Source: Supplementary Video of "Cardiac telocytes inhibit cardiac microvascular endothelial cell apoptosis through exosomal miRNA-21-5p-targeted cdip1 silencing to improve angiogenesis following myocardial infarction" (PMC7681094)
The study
The authors isolate cardiac telocytes, a type of interstitial cell, from the hearts of adult female Sprague-Dawley rats. They collect the vesicles these cells release into culture medium and test what the vesicles and their microRNA do to cardiac microvascular endothelial cells and in a rat model of myocardial infarction.

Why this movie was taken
It is part of the basic description of the collected vesicle preparation, alongside electron and atomic force microscopy. Vesicles were precipitated from 48 h conditioned medium with ExoQuick-TC, resuspended in PBS and recorded on a NanoSight NS300 for nanoparticle tracking analysis. No cells are in view and the paper describes no fluorescent label here: the signal is laser light scattered by particles in liquid, seen as bright spots on a dark field. The software tracks particles one by one, over a 10 to 1000 nm range, from their Brownian motion. Single greyscale panel with black side bars. Frame interval and scale are not given.

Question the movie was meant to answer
What particles does the preparation contain, how do they move in suspension, and what size distribution does that motion imply?

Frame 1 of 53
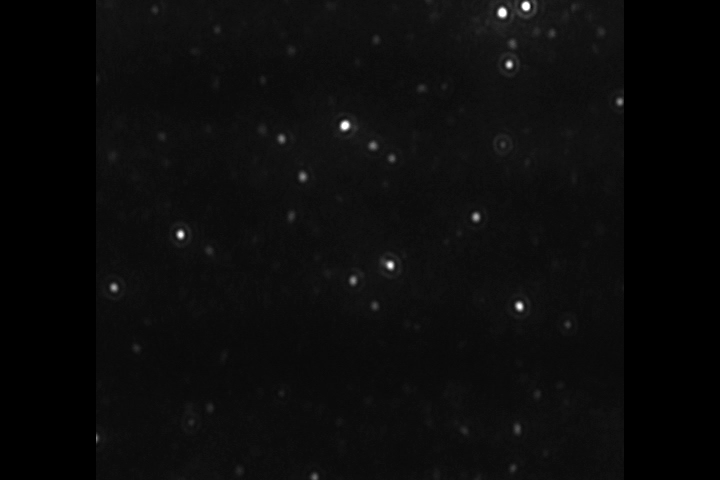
The particles in this suspension were collected from medium conditioned by cardiac telocytes, interstitial cells of the heart. Exosomes are known to form inside multivesicular endosomes and leave the cell when these fuse with the plasma membrane, as membrane-bound packages, commonly about 30 to 150 nm across, that can carry proteins and microRNA to neighbours such as endothelial cells. Here they are away from any cell, in PBS, with no motor or membrane traffic to move them. Collisions with water molecules should make each particle wander, smaller ones faster, and the tracking software converts that diffusion into hydrodynamic diameter.

At this moment the preparation is a dilute, mostly dispersed suspension: well over a hundred particles, most of them faint, scatter light as separate spots, with no large clump. Their intensities range from saturated to barely detectable, which suggests a mixed population, because scattering rises with the sixth power of diameter for particles this small; vesicles under about 50 nm usually go undetected by this method [PMC3280380]. Refractive index and depth also matter, and the ringed spots partly reflect focus, so spot width is not vesicle size. The brightest are probably larger vesicles or aggregates; lipoproteins and protein complexes co-precipitated by ExoQuick could also contribute, since scattering cannot identify exosomes. One still frame shows no motion, so diffusion remains to be seen.

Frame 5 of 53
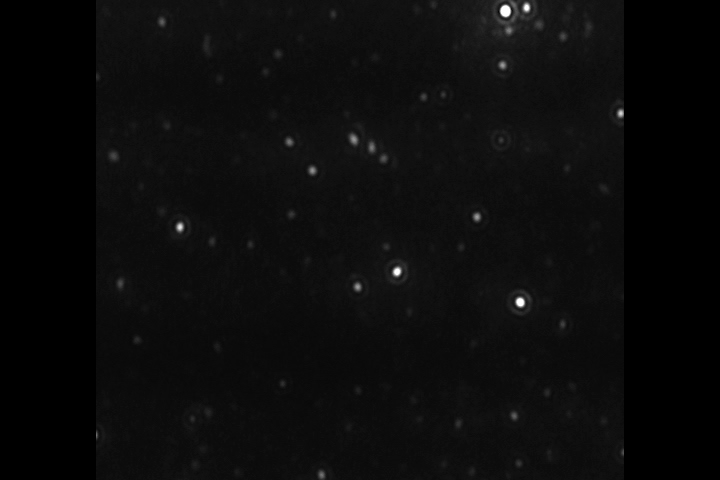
The particles are now visibly diffusing: neighbours step in different directions by different amounts and reverse between frames, with little shared drift, as expected from independent thermal collisions rather than bulk flow. Some barely leave their place while others travel several spot-widths. A few smear into short streaks, having moved within one exposure. Diffusivity should rise as hydrodynamic diameter falls, but four steps are too few to size any one particle.

Near the centre, a faint particle that overlapped a bright one separates from it, so the pair was probably passing at different depths rather than bound as an aggregate. Above them, three particles draw closer yet remain distinct, giving no sign of clumping.

One of the brightest particles dims sharply within two or three frames. A vesicle is unlikely to shrink that fast; it more likely moved in depth out of the brightest light or focus, or is an uneven aggregate that tumbled. My earlier reading of brightness as size therefore needs caution, and the motion is the better guide.

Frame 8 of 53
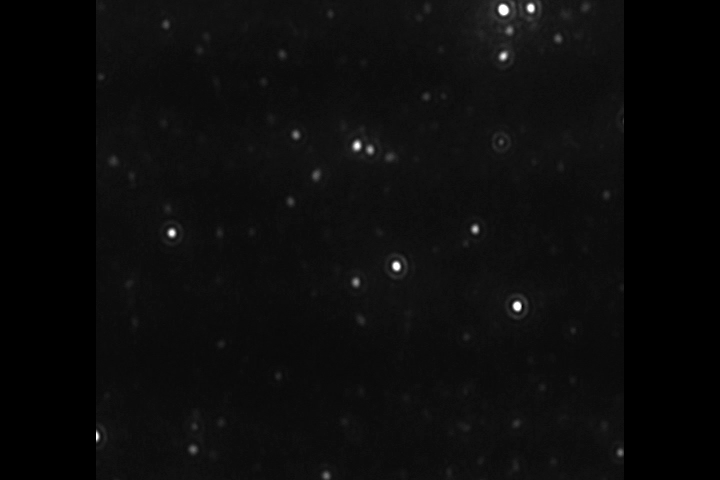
The particles keep diffusing independently, and some are also moving through the depth of the illuminated layer. One faint particle appears below the central bright pair where none was visible two frames earlier, and another lower down brightens as it shifts, so both probably entered better focus or stronger light. The bright particle that had dimmed sharply in the close trio regains about two-thirds of its peak signal by the next frame, so its dimming was a brief optical swing and not a loss or shrinkage of the vesicle. At the edges, one particle leaves while others edge inward from opposite sides, giving no sign of a shared current.

The close trio has come apart: two particles draw nearer while the third moves off and dims. Unlinked random walks explain this better than a rigid aggregate, although a weakly bound pair cannot be ruled out.

One dim, strongly ringed particle barely moves while neighbours of similar brightness wander further. It is probably a larger vesicle or aggregate lying out of focus, though it could be stuck to the chamber wall. This supports sizing by motion rather than brightness, but each track is still too short for a reliable diameter.

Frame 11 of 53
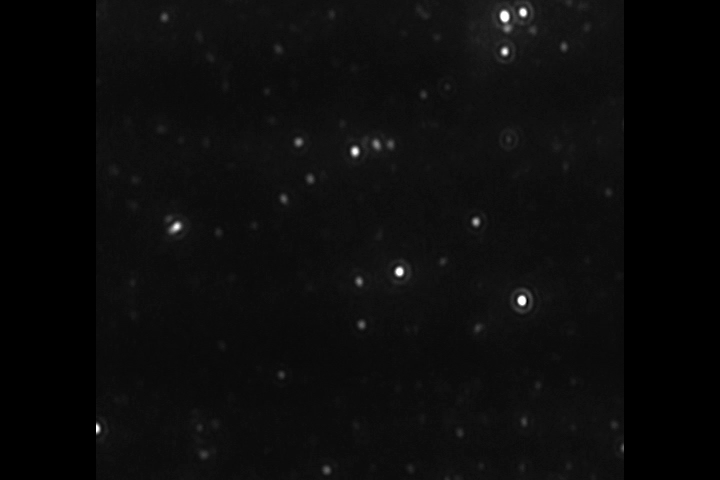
The particles keep exchanging neighbours by independent diffusion, which weakens the case for a bound pair at the centre. The two close particles there move apart while the third approaches the middle one, with no lasting unit. Near the top, two of the brightest particles draw together but stay distinct, so there is still no sign of clumping.

The ringed particle I suspected might be stuck to the wall takes small steps in much the same direction, shifting by about its core's width in total. Firm attachment now looks unlikely, and a slowly diffusing larger vesicle or aggregate lying out of focus fits better.

A bright particle on the left stretches along the direction of its latest step as a fainter one closes in. It probably moved during the exposure, though an overlapping particle could contribute. Another particle below the top pair dims and recovers within two frames, again favouring changing illumination or depth, or tumbling, over changing size.

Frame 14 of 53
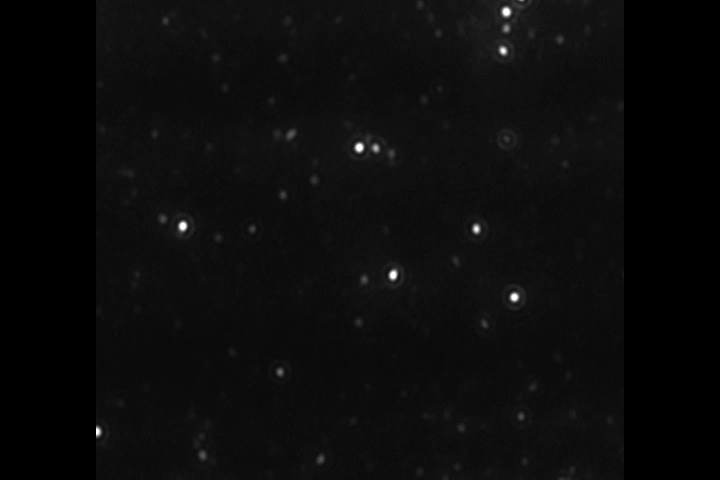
The particles continue to diffuse independently, and their mobilities differ clearly. The ringed particle shifts by less than its core's width, while a moderately bright one to the left of the central group travels well over a spot-width, partly doubles back and smears in two exposures. The second is probably smaller in hydrodynamic diameter, though a few steps are not a measurement.

The stretched bright particle on the left is compact again, and its faint neighbour has moved away. This favours motion during the exposure over an elongated aggregate. Near the top, the two bright particles that had drawn together part, and one of them diffuses out through the upper edge, which argues against binding. A faint particle nearly merges with the one that stays, then separates, so that contact was probably overlap in projection.

The central bright pair closes up again, as unlinked walks can, but weak association cannot be excluded. Below it, one bright particle dims sharply and recovers a frame later, just as another to its right brightens. Opposite changes argue against laser flicker and favour particle-specific effects such as depth, local illumination or tumbling.

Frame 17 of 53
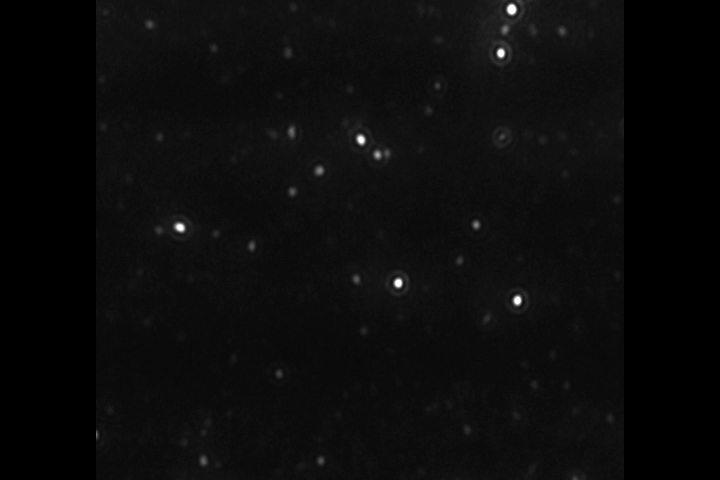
The particles keep diffusing independently, and the central group has changed partners: its middle particle moves away from the brightest one and closes on the faint third. This further weakens the bound-pair idea, though brief weak contact remains possible. On the left, a faint particle nearly touches a bright one, then separates again, so that too was probably a chance approach.

Just below centre, a bright particle elongates along its latest step and is compact a frame later, as expected if it moved during the exposure. To its right, a once-bright particle fades over two frames and partly recovers while barely shifting sideways. Movement in depth is likely, or tumbling if it is irregular.

A faint particle left of centre travels nearly twice as far as that elongated one, hinting at a smaller hydrodynamic diameter. The ringed particle now shifts about as far as a bright, well-focused one at lower right. Both have taken shorter steps than nearly all other particles since the start, so their similarity still fits two comparatively large, slowly diffusing scatterers.

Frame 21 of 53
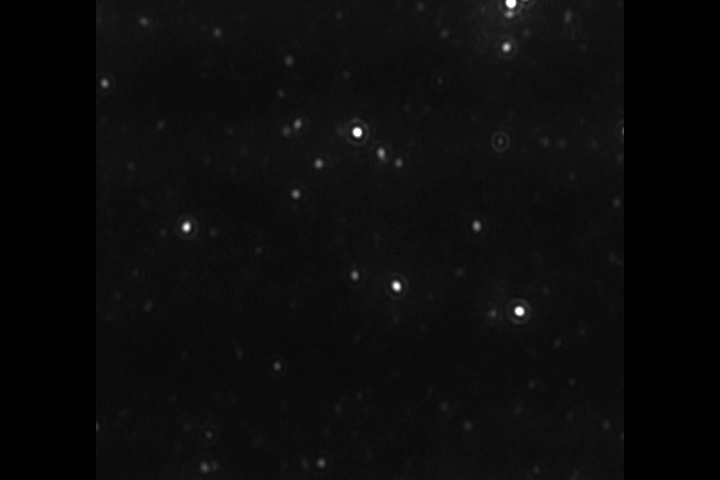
The particles continue to diffuse independently, and the central group rearranges again. The middle particle and the faint third, almost touching before, pull apart to about twice their separation, so their contact was brief and gives no sign of lasting aggregation. The middle particle looks elongated for three frames, but its long axis turns with each step, which favours motion during the exposure over a rigid doublet; tumbling remains possible.

The bright particle at lower right dims and recovers twice while stepping steadily downward, although others do not follow that rhythm. My earlier depth explanation is less convincing for such rapid alternation; tumbling of an uneven particle or patchy illumination is at least as likely.

That particle now travels more than twice as far as the ringed one, though the two moved about equally over the previous interval. Random walks produce such reversals, so short tracks cannot rank these particles by hydrodynamic diameter.

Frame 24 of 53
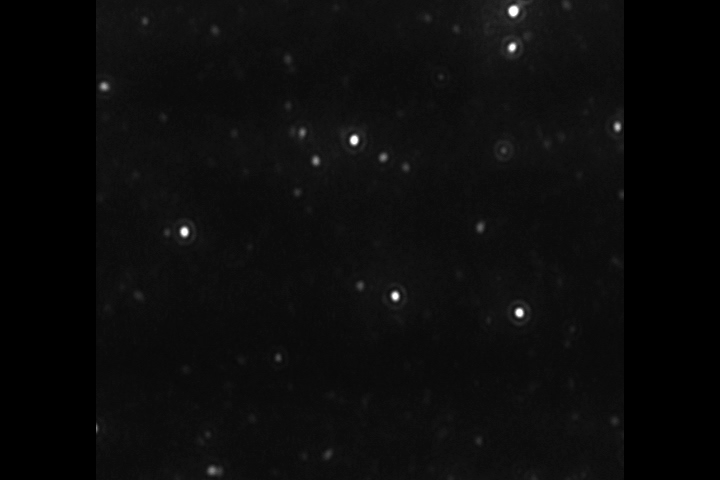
The particles remain in thermal motion, and mobility rankings flip again. The ringed particle moves about 1.5 spot-widths while the lower-right one ends almost where it began, reversing the previous interval. Several bright particles, including the ringed one, move the same way in successive frames, but others go the opposite way. Chance still explains this, though a weak drift beneath the diffusion cannot be excluded, and it would need subtracting before sizing.

The middle particle of the central group becomes compact as its neighbours spread, further favouring motion during the exposure over a doublet. At the lower left, by contrast, two faint particles keep nearly the same spacing, shift together, then almost merge. A weak association is possible; four frames cannot separate it from chance.

The lower-right particle dims and then recovers as the second particle at the top brightens and then dims. This opposite timing argues against laser flicker and suggests tumbling, depth or local illumination. A bright particle also enters at the right edge.

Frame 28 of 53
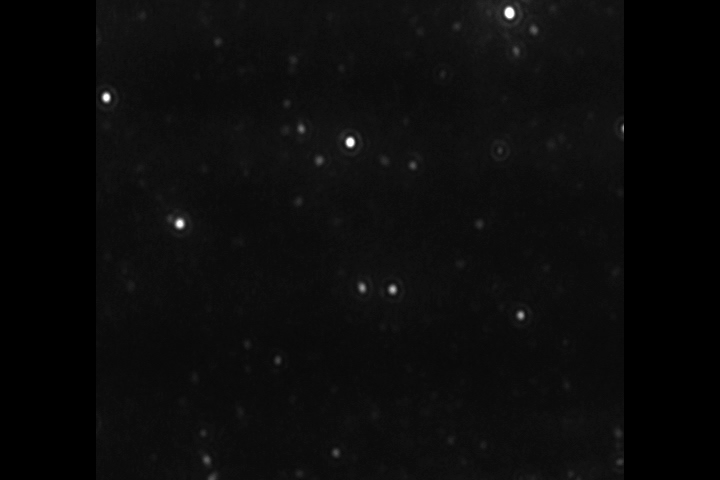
The particles keep diffusing independently, and some appear to be changing depth as well as position. The lower of the bright pair at the top fades over two frames and stays dim, while the left-edge particle brightens as it works steadily downward. Movement through the focus or light sheet explains the sustained fade better than tumbling, though this is not certain.

The lower-left pair, almost merged before, opens to more than twice its earlier separation, then roughly holds that spacing. This argues against a rigid doublet, so close passage is the simpler reading of their association. On the left, a faint particle closes on a bright one until their images overlap. Five frames cannot show whether they bind.

Several bright particles shift leftward, but the lower-right one and several fainter particles go the other way. Any shared drift is therefore weak beside the individual motion. The right-edge particle is slipping out of view, shortening the track available for sizing.

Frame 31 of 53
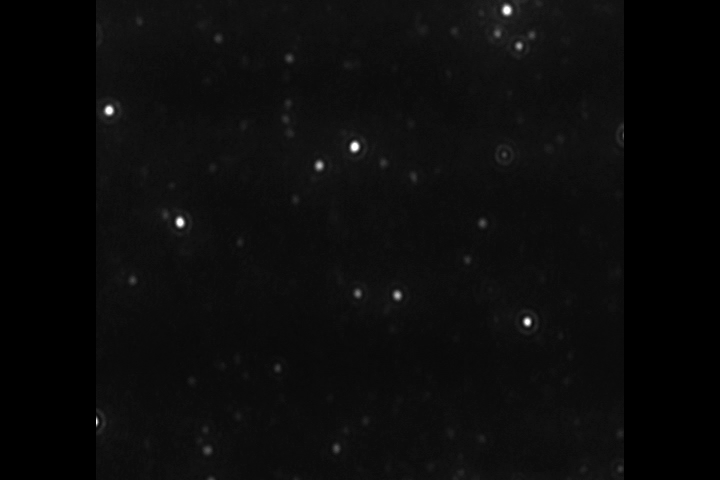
The particles keep diffusing independently, and the overlap on the left now looks like a chance passage. The faint particle merges with its bright neighbour for one frame, then opens a gap wider than before, so stable binding is unlikely. Another faint particle emerges from the glare of the brightest one at the top and moves away. The central pair also widens steadily, so the preparation still shows no lasting aggregation.

The lower top particle, which I described as fading and staying dim, brightens abruptly in one frame with almost no sideways movement. My preference for slow passage through the focus over tumbling therefore looks too strong.

The ringed particle, the upper central one and the right member of the central pair shift almost equally down and right. Weak drift could contribute, but the bright left particle barely moves and the topmost goes up and left, so shared flow is not dominant.

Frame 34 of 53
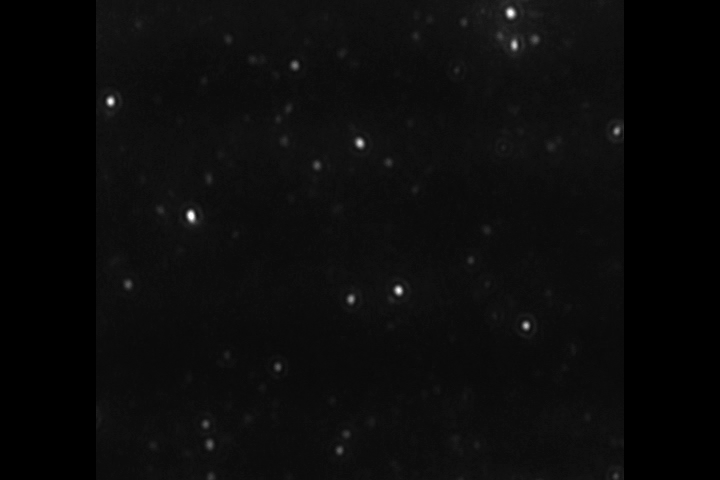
The particles go on diffusing independently, and their walks carry some in and out of the recorded volume. The particle that was slipping past the right edge comes back fully into view, probably the same one, while a bright one is lost at the lower left edge. Such reversals at a boundary fit random walks better than flow, and each break shortens a track and so makes its size estimate less certain.

The bright left particle moves away from its former faint neighbour, roughly doubling their gap, and the central pair also widens. Both weaken the case for binding. A faint particle does stay close beside the right member of that pair for three frames, too briefly to separate weak association from chance.

The ringed particle fades steadily while shifting little sideways until the last frame. A move in depth would do this, but so would weaker local light, and three frames are too few to show that it is leaving the light sheet. The lower-right one dims and partly recovers within two frames, for which tumbling or patchy light remains as plausible.

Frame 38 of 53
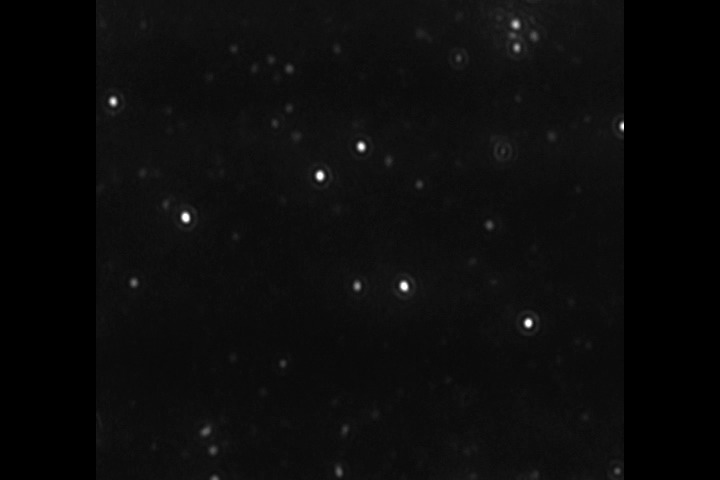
The particles keep diffusing, but a weak shared drift now looks more likely than before. Most bright ones end slightly to the right, while their vertical steps differ in direction and size. The bright left particle and a fainter one at upper left go the other way, so individual Brownian motion still dominates. Drift common to all tracks would need subtracting, since it would make diffusion look faster and diameters smaller.

At the bottom, the pair near the centre opens to more than twice its gap, which argues against binding. The pair at lower left roughly holds its spacing while moving down together, so weak association remains possible there.

The ringed particle regains its brightness in one frame, so its fade was a passing change in depth or local light, not an exit. A dim particle left of the upper central one builds to saturation over four frames, probably entering better light or focus. The lower-right particle instead dims, then recovers sharply in one frame with little sideways movement; tumbling or patchy light remains plausible. These swings make brightness in any single frame a poor guide to vesicle size.

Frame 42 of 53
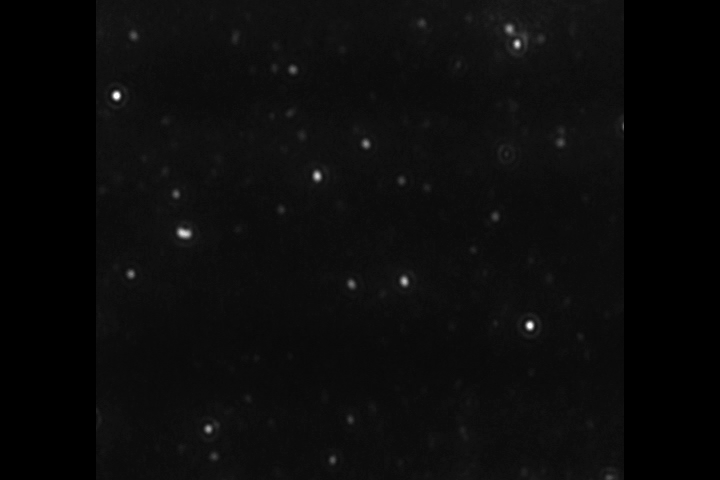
The particles continue to diffuse independently, and the bright ones no longer agree: several shift right, but those around the centre and at left stay put or go left. Their disagreement does not remove the drift. Averaged over all particles followed so far, a slow rightward creep persists, less than a tenth of a typical single-frame step, so only many particles over many frames reveal it.

The bright left particle works steadily downward. It stretches roughly along its step, turns compact, then becomes two-lobed along a nearly perpendicular axis. Motion during the exposure explains the first stretch; for the second, a tumbling doublet or a brief overlap is also possible. The bright particle at upper left trails a tail back along its latest step, then rounds up, so motion fits there.

The two bright particles at the top draw almost into contact yet stay distinct, while the lower-left pair opens early and holds its new gap, weakening the case for binding. The lower-right particle dims and recovers twice with little net displacement, again suggesting tumbling or patchy light, not size change.

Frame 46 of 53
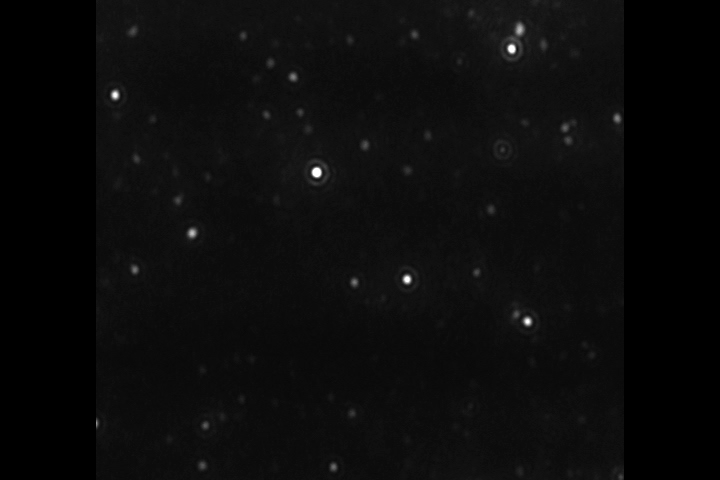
The particles remain a dispersed, freely diffusing suspension, and the two-lobed left particle now looks more like one scatterer blurred by its own movement. It is compact in the next frame with no similarly bright partner beside it, and its net steps go right, roughly along the lobed axis. My suggestion of a brief overlap is therefore less likely, though a tumbling doublet remains possible. It ends the interval dimmer.

The particle left of the upper central one brightens steadily again to saturation while moving little sideways, as the upper central one itself fades to about a third of its signal. Opposite, gradual changes in such close neighbours favour separate slow moves in depth over a change in the laser. The lower-right one again dims and recovers within three frames, so different causes may underlie these brightness changes, neither requiring a change in vesicle size.

The lower-left pair widens steadily, further weakening the case for binding. A faint particle closes on the bright lower-right one until they almost touch; this could be weak association or overlap at different depths. At the right edge, a particle diffuses back into view, beginning a track too short to size.

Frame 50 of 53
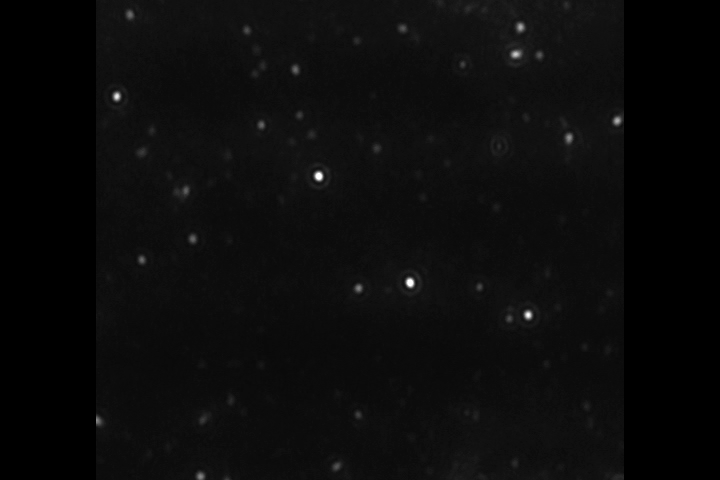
The particles remain dispersed and freely diffusing, with several chance encounters but no convincing binding. The faint companion of the bright lower-right particle smears, briefly closes in again, then opens a wider gap, so overlap at different depths now looks likelier than association. The two bright particles at the top also separate.

Two encounters remain open. In a close group at upper right, two particles nearly merge into a short trail and then a single brighter spot, while at mid-left a particle gains a near-equal neighbour. Overlap in projection is the simplest reading for both; only a shared path over many frames would indicate an aggregate.

I explained the steady brightening left of the upper central particle as slow movement in depth, but that brightened particle dims in one frame and largely recovers within three, so tumbling or uneven light probably contributes. The upper central one stays dim. The bright left particle dims abruptly and also stays dim, which better fits a change in depth.

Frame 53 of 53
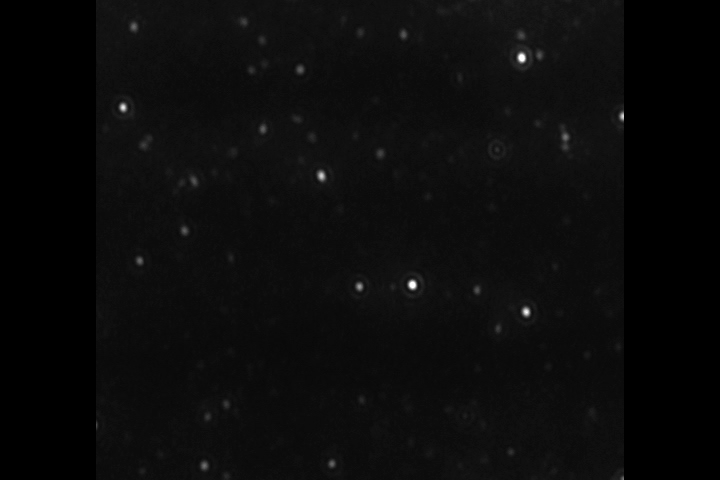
The particles end the movie still dispersed and diffusing. The bright upper-right spot draws out and separates into two, beside a third. This favours overlap over a compact aggregate, but all three stay close, so weak association remains possible. The mid-left pair widens, then roughly holds its gap while both go up and right; this argues against a rigid doublet, not a loose link. The faint companion of the lower-right particle moves well clear, so that contact was passing. Two faint particles at left now nearly touch.

At the top, one particle brightens to saturation as its upper neighbour fades, again favouring depth, tumbling or local light over laser flicker. The right central particle dims in one frame and recovers in two, with little net movement.

Overall, the movie supports a mixed suspension moving mainly by Brownian motion over a faint rightward drift, with no progressive clumping. Particles followed for most of the movie differ about threefold in mobility, and those slow in the first half tend to be slow in the second, so they do differ in hydrodynamic diameter. Without scale, frame interval and viscosity, I cannot turn this into nanometres or tell exosomes from co-precipitated particles.

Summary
Cardiac telocytes released the material from which this preparation was precipitated, but outside the cell its particles have no motor or membrane traffic to move them. Water collisions drive them instead, and smaller hydrodynamic diameters should diffuse faster. In frame 1 the suspension holds well over a hundred separate scatterers, from barely detectable to saturated. By frame 5 neighbours are stepping in different directions and reversing. Between frames 8 and 34 particles cross the field edges, fade in and out, and exchange neighbours: the central trio closes by frame 14 and spreads by frame 24, and the left pair overlaps at frames 28 to 29 but is apart by frame 31. A slow rightward drift, less than a tenth of a typical single-frame step, runs through the whole movie. Brightness swings in individual particles without matching displacement and without a common rhythm, so through depth, uneven light or perhaps tumbling, not laser flicker. At frame 53 the particles remain dispersed, with no progressive clumping, although a close upper-right group is unresolved.

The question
The movie answers partly. It shows clearly how the particles move: mean squared displacement, with drift removed, grows in proportion to time over the first eight or so frames and equally in both directions once the horizontal squeeze of the image is allowed for, as free Brownian motion predicts. It also shows a mixed preparation. Among 44 particles followed for at least 35 frames, mobility spans about threefold, more than one particle size would give by chance; slow particles in the first half tend to stay slow in the second; and brighter particles tend to be slower, as expected if they are larger. Four-frame intervals cannot rank sizes (the ringed and lower-right particles swapped between frames 21 and 24), but whole tracks can. Faint, fast particles are lost most easily, so the followed set leans towards the slow end. The movie does not give the distribution in nanometres, which needs scale, frame interval, temperature and viscosity, and scattering cannot distinguish exosomes from lipoproteins, protein complexes or aggregates. In other work, polymer precipitation gave the least pure vesicles of the methods compared [PMC7810129].

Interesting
The lower-right particle repeatedly dims and recovers with little sideways movement (frames 17 to 24, 33 and 38 to 42), and over the movie it is the slowest of those followed. It could be a large, non-spherical aggregate that tumbles. By calculation, a 100 nm vesicle in water reorients in a fraction of a millisecond, so its tumbling would average out within a video exposure; at about 30 frames per second, usual for this method [PMC3280380], only particles of several hundred nanometres should flicker this way. Patchy light or depth also fits. Depolarised scattering and cryo-electron microscopy could test its shape.

A faint particle stays near the bright left one from about frame 10 to 49, overlapping it at frames 28 to 29. Their steps are uncorrelated and independent walkers would often stay this close, so long company is not binding. The upper-right group (frames 49 to 53) was followed too briefly for that test. Longer tracks, a dilution series and vesicles purified by size exclusion would show whether any partners move together more than chance predicts.

Many scatterers stay near the detection limit (frames 1 to 53). They could be small vesicles or co-precipitated lipoproteins and proteins, or larger particles out of focus. I am confident they are present, not of their identity. Fluorescent tracking of CD9, CD63 or CD81, before and after detergent, with precipitated unconditioned medium as control, could separate these.

